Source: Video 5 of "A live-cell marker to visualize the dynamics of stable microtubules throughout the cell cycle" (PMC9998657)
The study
The authors build StableMARK, a fluorescent marker intended to show the long-lived (stable) subset of microtubules in living cells. It is a truncated human Kinesin-1 (residues 1–560) with the G234A rigor mutation, so it unbinds very slowly, fused to two copies of mNeonGreen. They test it in cultured cells and use it to film stable microtubules.

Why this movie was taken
It is part of the basic description of how individual labelled microtubules behave in untreated cells. A live U2OS cell (human cell line) expressing StableMARK is filmed by TIRF microscopy, close to the coverslip. Single panel, one channel, in inverted contrast: dark signal is StableMARK. The marker decorates microtubules in speckles, which can serve as reference points along a filament. Microtubules without the marker are not shown. One frame per second, 34 frames, 33 s in total; the printed clock reads min:s. No scale bar is visible in the frames supplied.

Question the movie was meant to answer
What, if anything, do individual StableMARK-labelled microtubules do over about half a minute, in position, shape and length?

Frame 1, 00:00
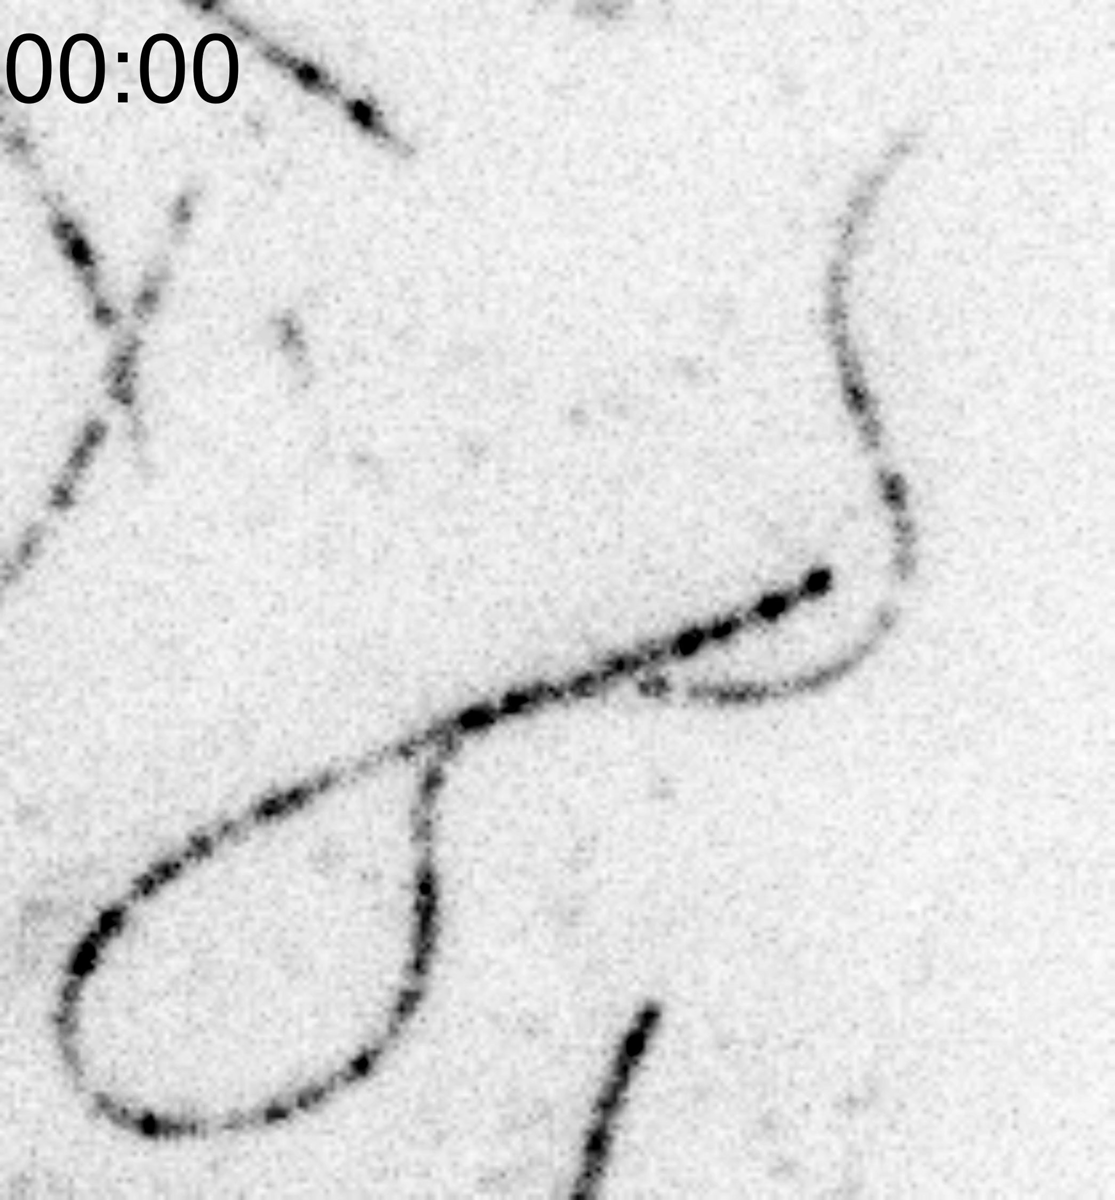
The system is the stable subset of microtubules in an interphase-like U2OS cell. These are hollow tubulin polymers that, unlike their dynamic neighbours growing and shrinking within minutes, resist depolymerization and often carry acetylated or detyrosinated tubulin. In other work they serve as preferred tracks for kinesin-1 and persist for much longer. StableMARK, a rigor kinesin-1, holds on to their lattice without walking, so its uneven speckles can act as landmarks. If speckles and ends shift together, the filament is sliding; if an end moves relative to fixed speckles, its labelled length is changing.

At time zero, few microtubules carry the marker, and several are strongly curved. One bends through a teardrop loop and returns to a straighter, more heavily labelled stretch, where two segments probably overlap or bundle. An S-shaped microtubule curves in beside that same stretch and may be a continuation of the loop's returning arm. Because isolated microtubules are very stiff, such tight bends imply that motors, crosslinks or surrounding cytoplasm are holding or pushing them. The heavily labelled stretch stops abruptly at a bright spot, probably a true end, whereas fading ends elsewhere may be microtubules leaving the TIRF layer or sparser marker. One frame cannot reveal motion or polarity.

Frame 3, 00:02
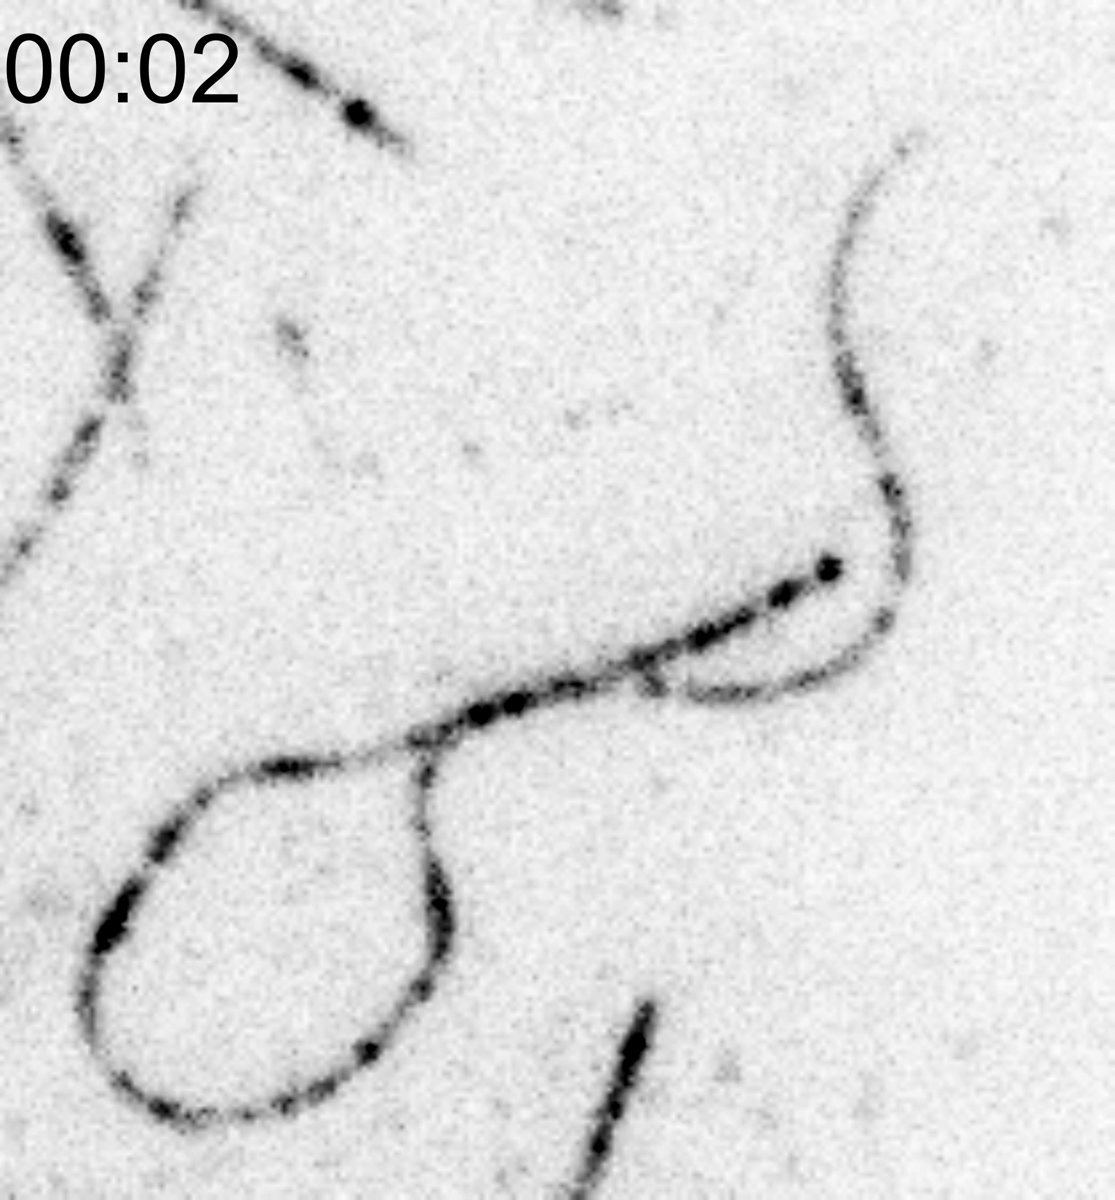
The looped microtubule is being deformed by a force acting on its far end, and it yields abruptly: it nearly holds its shape for the first second, then in the next the whole far bend shifts toward the neck. The loop becomes about 6% shorter along its long axis, so the outer arm can no longer lie straight and bends from a smooth arc into a shoulder. The opposite arm bulges outward just below the neck, as if the loop were squeezed or carried sideways.

The heavily labelled stretch also advances slightly at its free end, and the StableMARK speckles behind that end move with it. This favours sliding over growth. The loop loses about as much contour as the tip gains, so a little lattice leaves through the neck; the shoulder is therefore not made by extra lattice pushed in from the tip side. Lattice-bound motors, such as dynein or endogenous kinesins anchored elsewhere, or an unlabelled structure moving against the bend could supply the force; the rigor marker itself cannot walk.

The neighbouring S-shaped microtubule barely moves, which argues against stage drift or bulk flow. No clear length change is visible.

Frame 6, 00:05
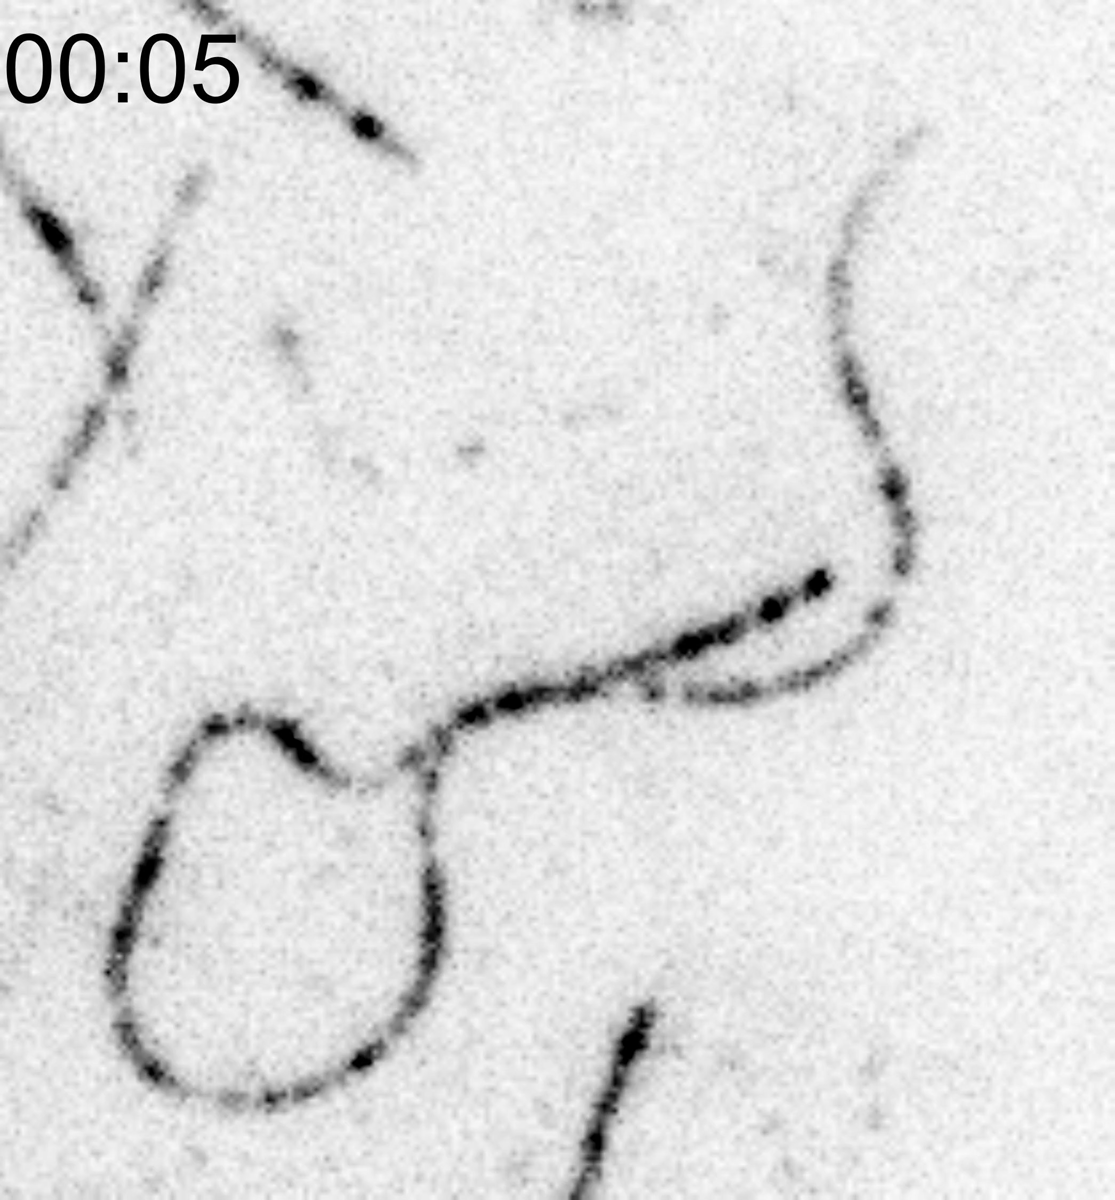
The looped microtubule is buckling further because its far end keeps moving toward the neck while the amount of lattice in the loop stays the same. Over these three seconds the loop shortens along its long axis by roughly another 7%, yet its traced contour hardly changes. The excess has to go into bending: the shoulder on the outer arm sharpens into a hump, and the faintly labelled lattice just before the neck dips into a trough. The StableMARK patch on this arm stays about as far from the neck, measured along the filament, and the spacing between the two main patches also holds, so the microtubule is bent rather than lengthened or fed from outside. The opposite arm shifts less and its earlier bulge flattens.

The heavily labelled stretch no longer advances: its tip and the speckles behind it shift back together, roughly to where they began. The forward sliding was therefore not sustained. A force applied at the far bend, perhaps from attached motors or a passing organelle, explains the hump better than a push along the filament from its tip, but no source is visible.

Elsewhere, a straight microtubule moves slightly toward its visible end with both bright speckles keeping their spacing, suggesting sliding, while the S-shaped one holds its form. Forces therefore act locally on individual filaments.

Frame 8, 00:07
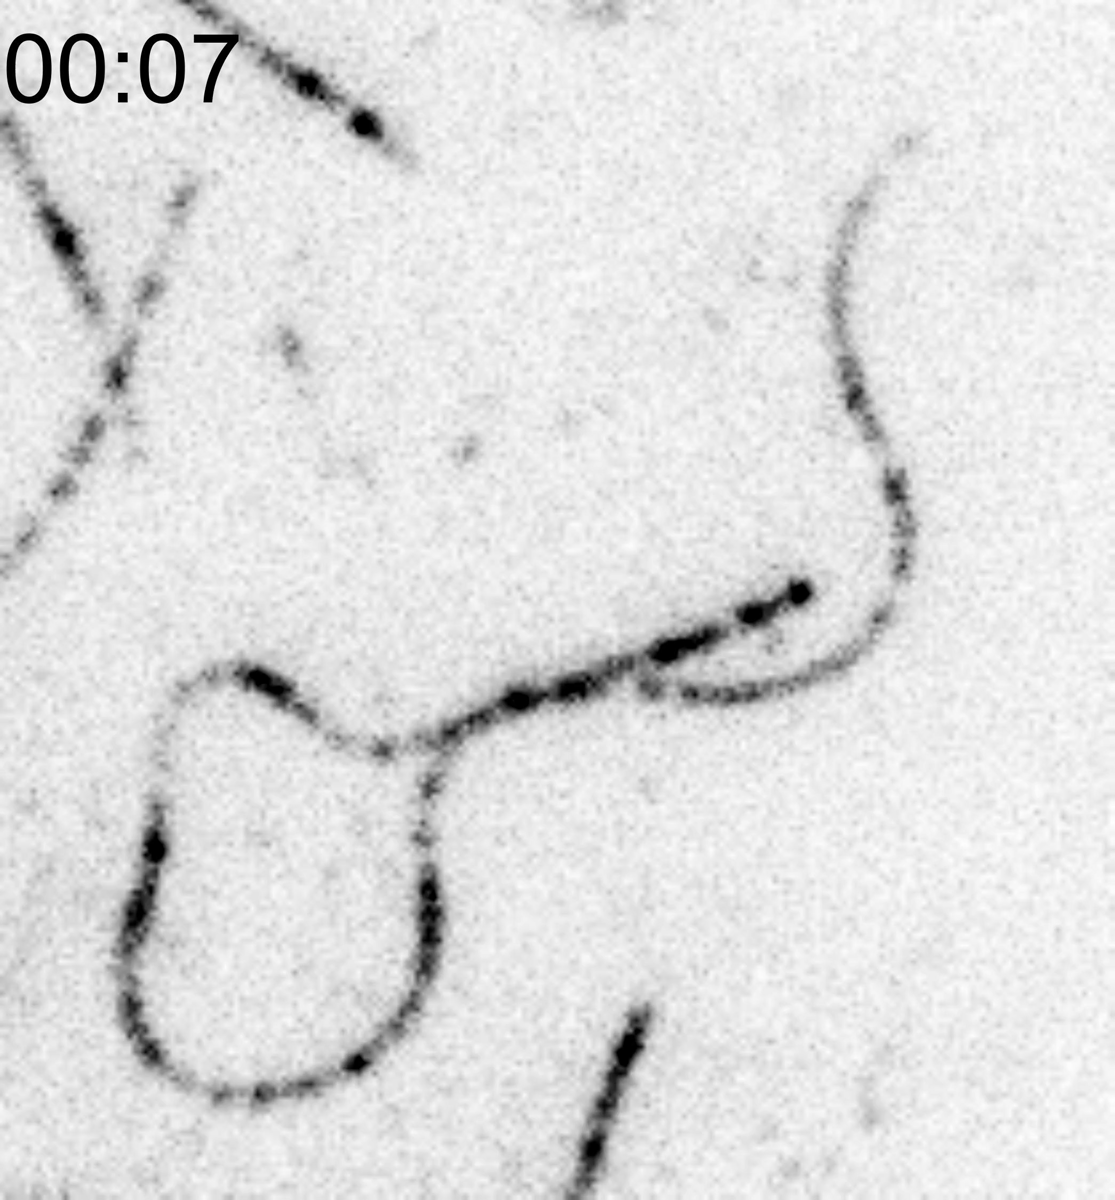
The heavily labelled microtubule now slides backward toward the loop: its free end holds for the first second, then retreats in the next, and the StableMARK speckles behind it retreat too with their spacing kept. The lattice is therefore moving, not losing tubulin from its end.

The loop gains lattice in both seconds, starting before the tip moves, so slack in the overlap is probably taken up first. The far bend, which had been advancing, nearly stops, and the extra lattice goes into the hump instead: it grows taller, its patch moves away from the neck, the trough becomes shallower, and the shoulder briefly kinks before easing slightly. This is the first clear inflow of lattice into the loop, and it fits an outer arm continuous with the retreating strand. Elastic recoil, opposing motors or a slipping crosslink could drive it. The opposite arm barely moves. Speckles rearrange along the heavily labelled stretch near the neck, probably because overlapping segments shift past each other.

The S-shaped microtubule keeps its curve. The straight one that seemed to slide earlier has stalled, while a neighbour's patch shifts toward a crossing filament, again pointing to local forces.

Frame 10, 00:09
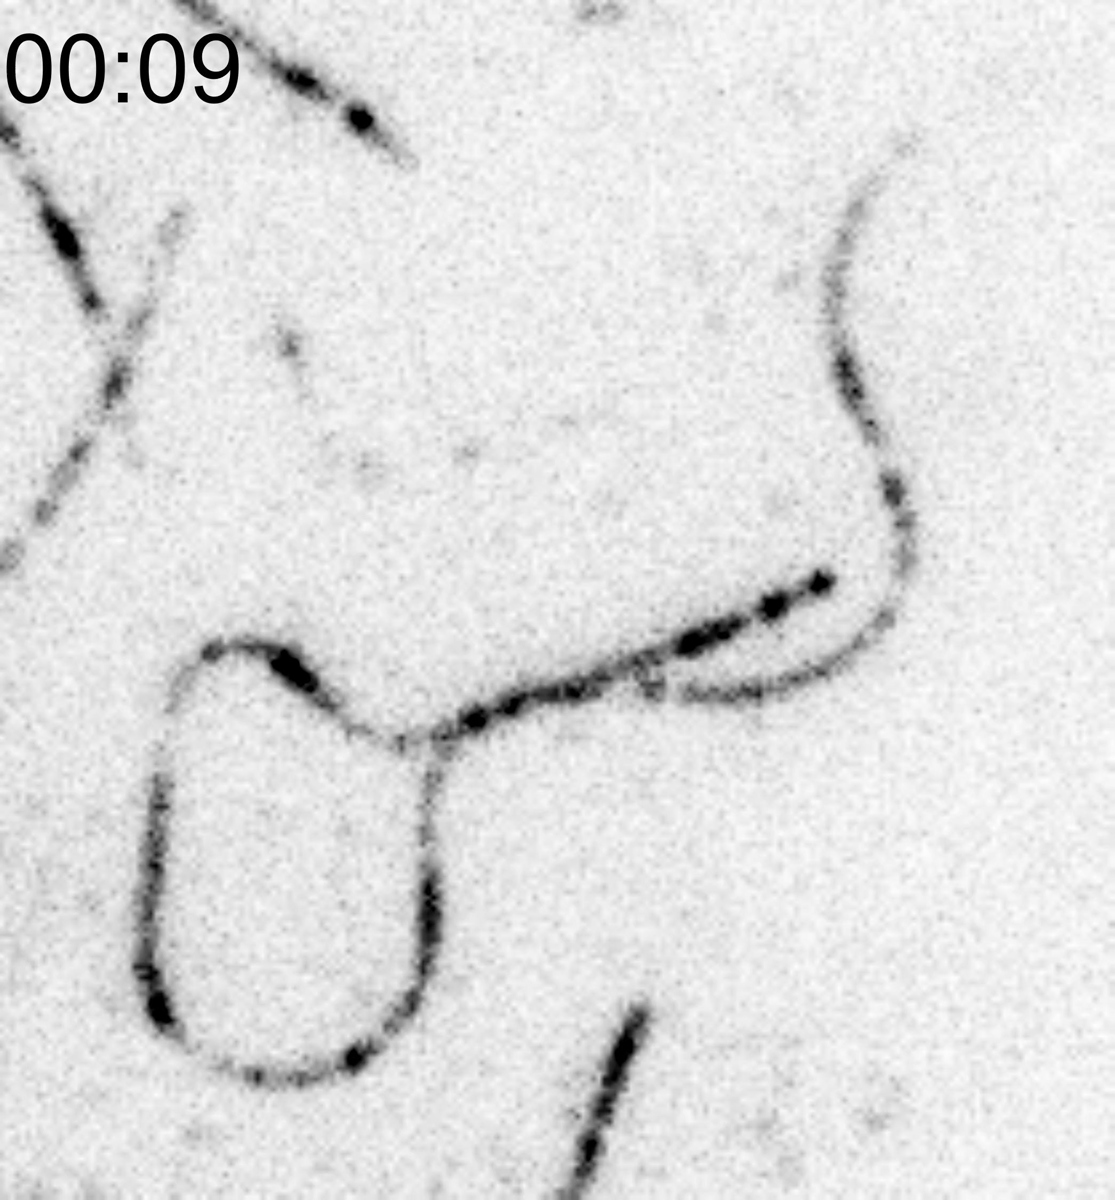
The looped microtubule reverses again and now threads lattice through the neck toward its free end. The outer arm moves first: its StableMARK patch heads toward the neck while the tip holds still, then in the next second the tip and the speckles behind it advance together. Over both seconds patch and tip travel similar distances, so this arm and the tip are probably one continuous filament, and the neck is a passable guide rather than a fixed block.

The far side of the loop is drawn along and straightens, while speckles on the returning arm barely move, so slack is being taken up there. Because that arm and the S-shaped microtubule stay put, the sliding strand probably passes alongside them at the overlap, which would explain the changing speckles near the neck. Motors acting along this overlap could drive it, but none is visible.

Separately, one of the crossing filaments draws back from its visible end, with its speckles apparently shifting the same way, suggesting sliding rather than shortening.

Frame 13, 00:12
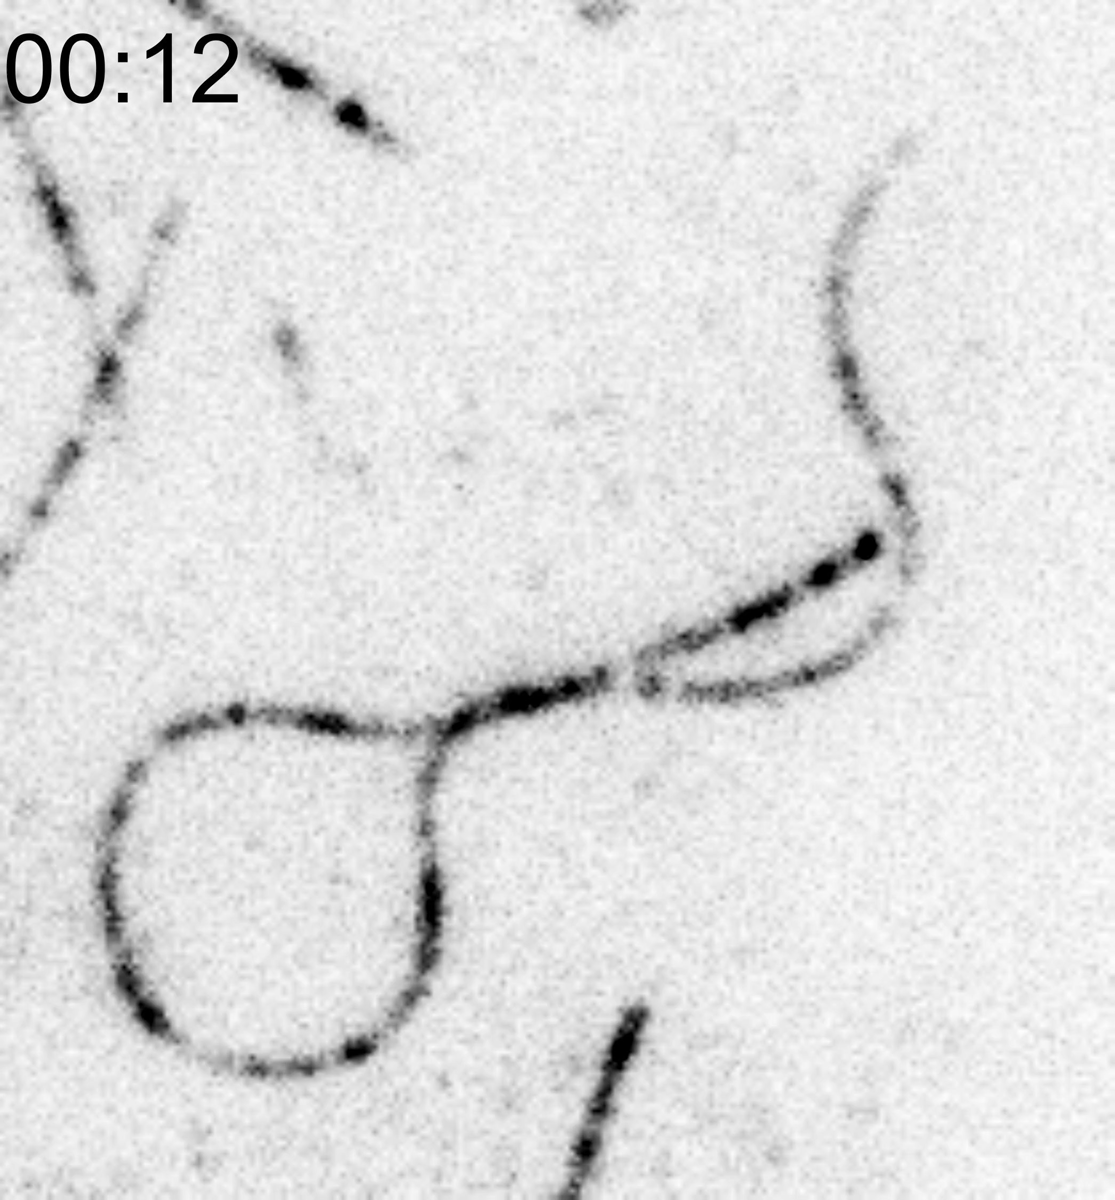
The looped microtubule reels its buckled outer arm out through the neck and opens into a rounder loop, still shorter than the long teardrop it began as. It holds for the first second, then its free end advances in each of the next two. The StableMARK speckles behind the tip keep their spacing, and the loop loses nearly as much contour as the tip gains, which supports one continuous sliding filament.

The hump and trough flatten while the far side bows outward, probably because elastic bending energy stored at the shoulder spreads into a gentler curve. Pull from the neck, perhaps by unseen motors, and elastic recoil may act together. The returning arm stays put.

A gap in label opens along the overlap, but speckles on both sides of it move together, so sparse marker explains it better than breakage. The tip now nears the S-shaped microtubule without visibly bending it.

Elsewhere, the straight two-speckled microtubule slides back, away from its visible end, with its speckle spacing unchanged, so reversal is not confined to the loop. The crossing filaments shift the same way in the last second, hinting at shared local drag.

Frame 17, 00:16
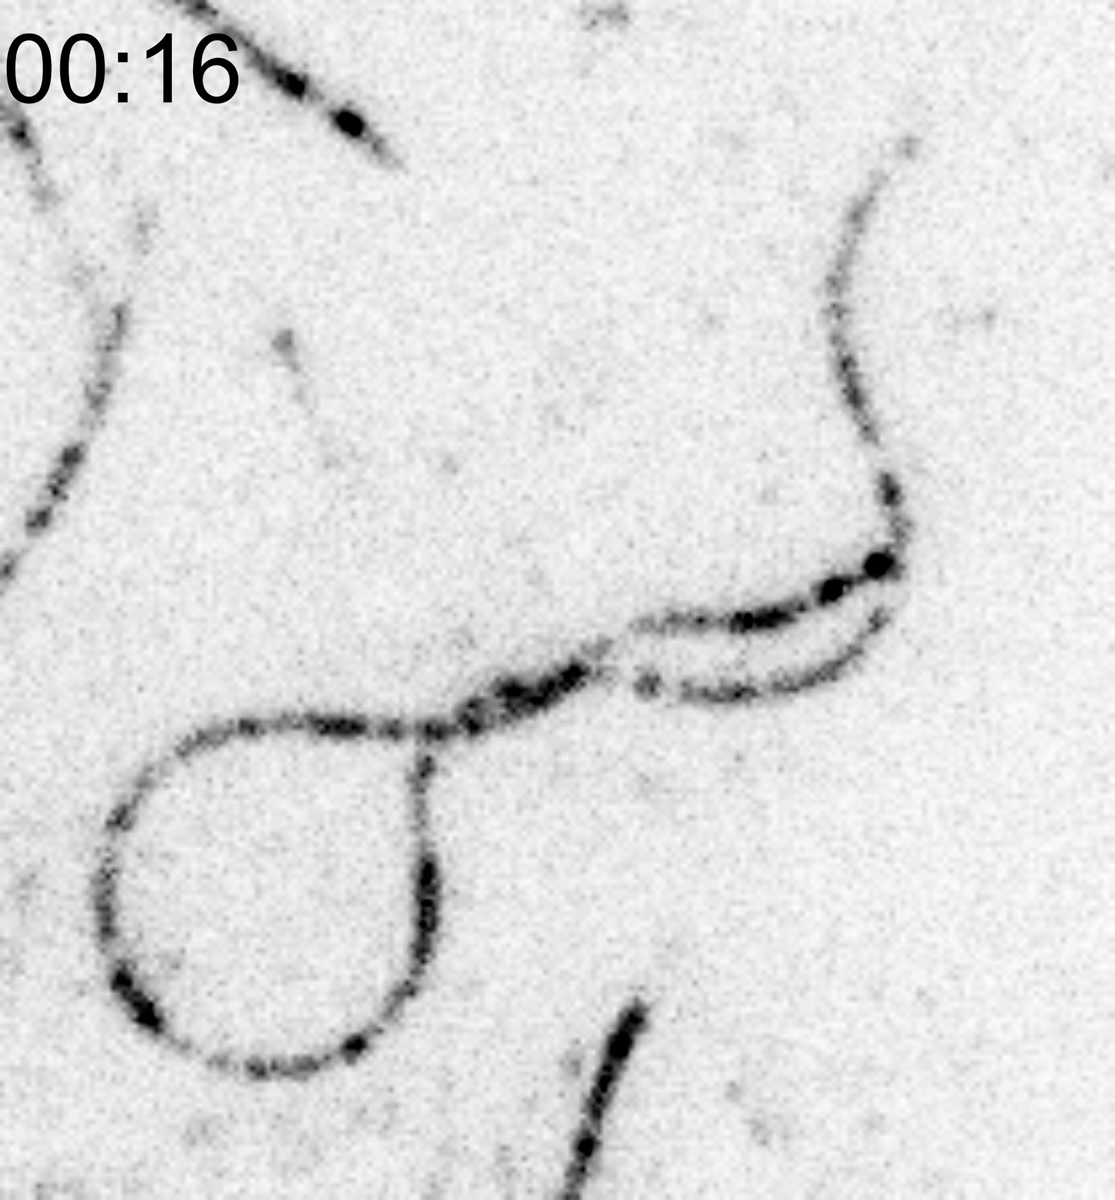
The sliding microtubule runs short of room at its free end and begins to bend there instead. Its tip swings sideways toward the S-shaped microtubule in the first second, then nearly stalls where the two meet or cross. The outer-arm StableMARK patch still creeps toward the neck and the remaining hump smooths into a rounder loop, while the once-straight strand behind the tip bows away from the returning arm, most strongly in the last second. Tip speckles keep their spacing, so compression between incoming lattice and a hindered tip is a better explanation than growth. The S-shaped microtubule could be that obstacle, but it is not visibly pushed outward, and sideways pulling by unseen motors could also bend the strand.

The overlap now resolves into two strands, which supports a sliding microtubule lying beside the returning arm.

Among the crossing filaments, one patch retreats along its axis, fastest around 14 s, while lower speckles on its partner stay put. This weakens my suggestion of shared drag and favours forces on individual filaments.

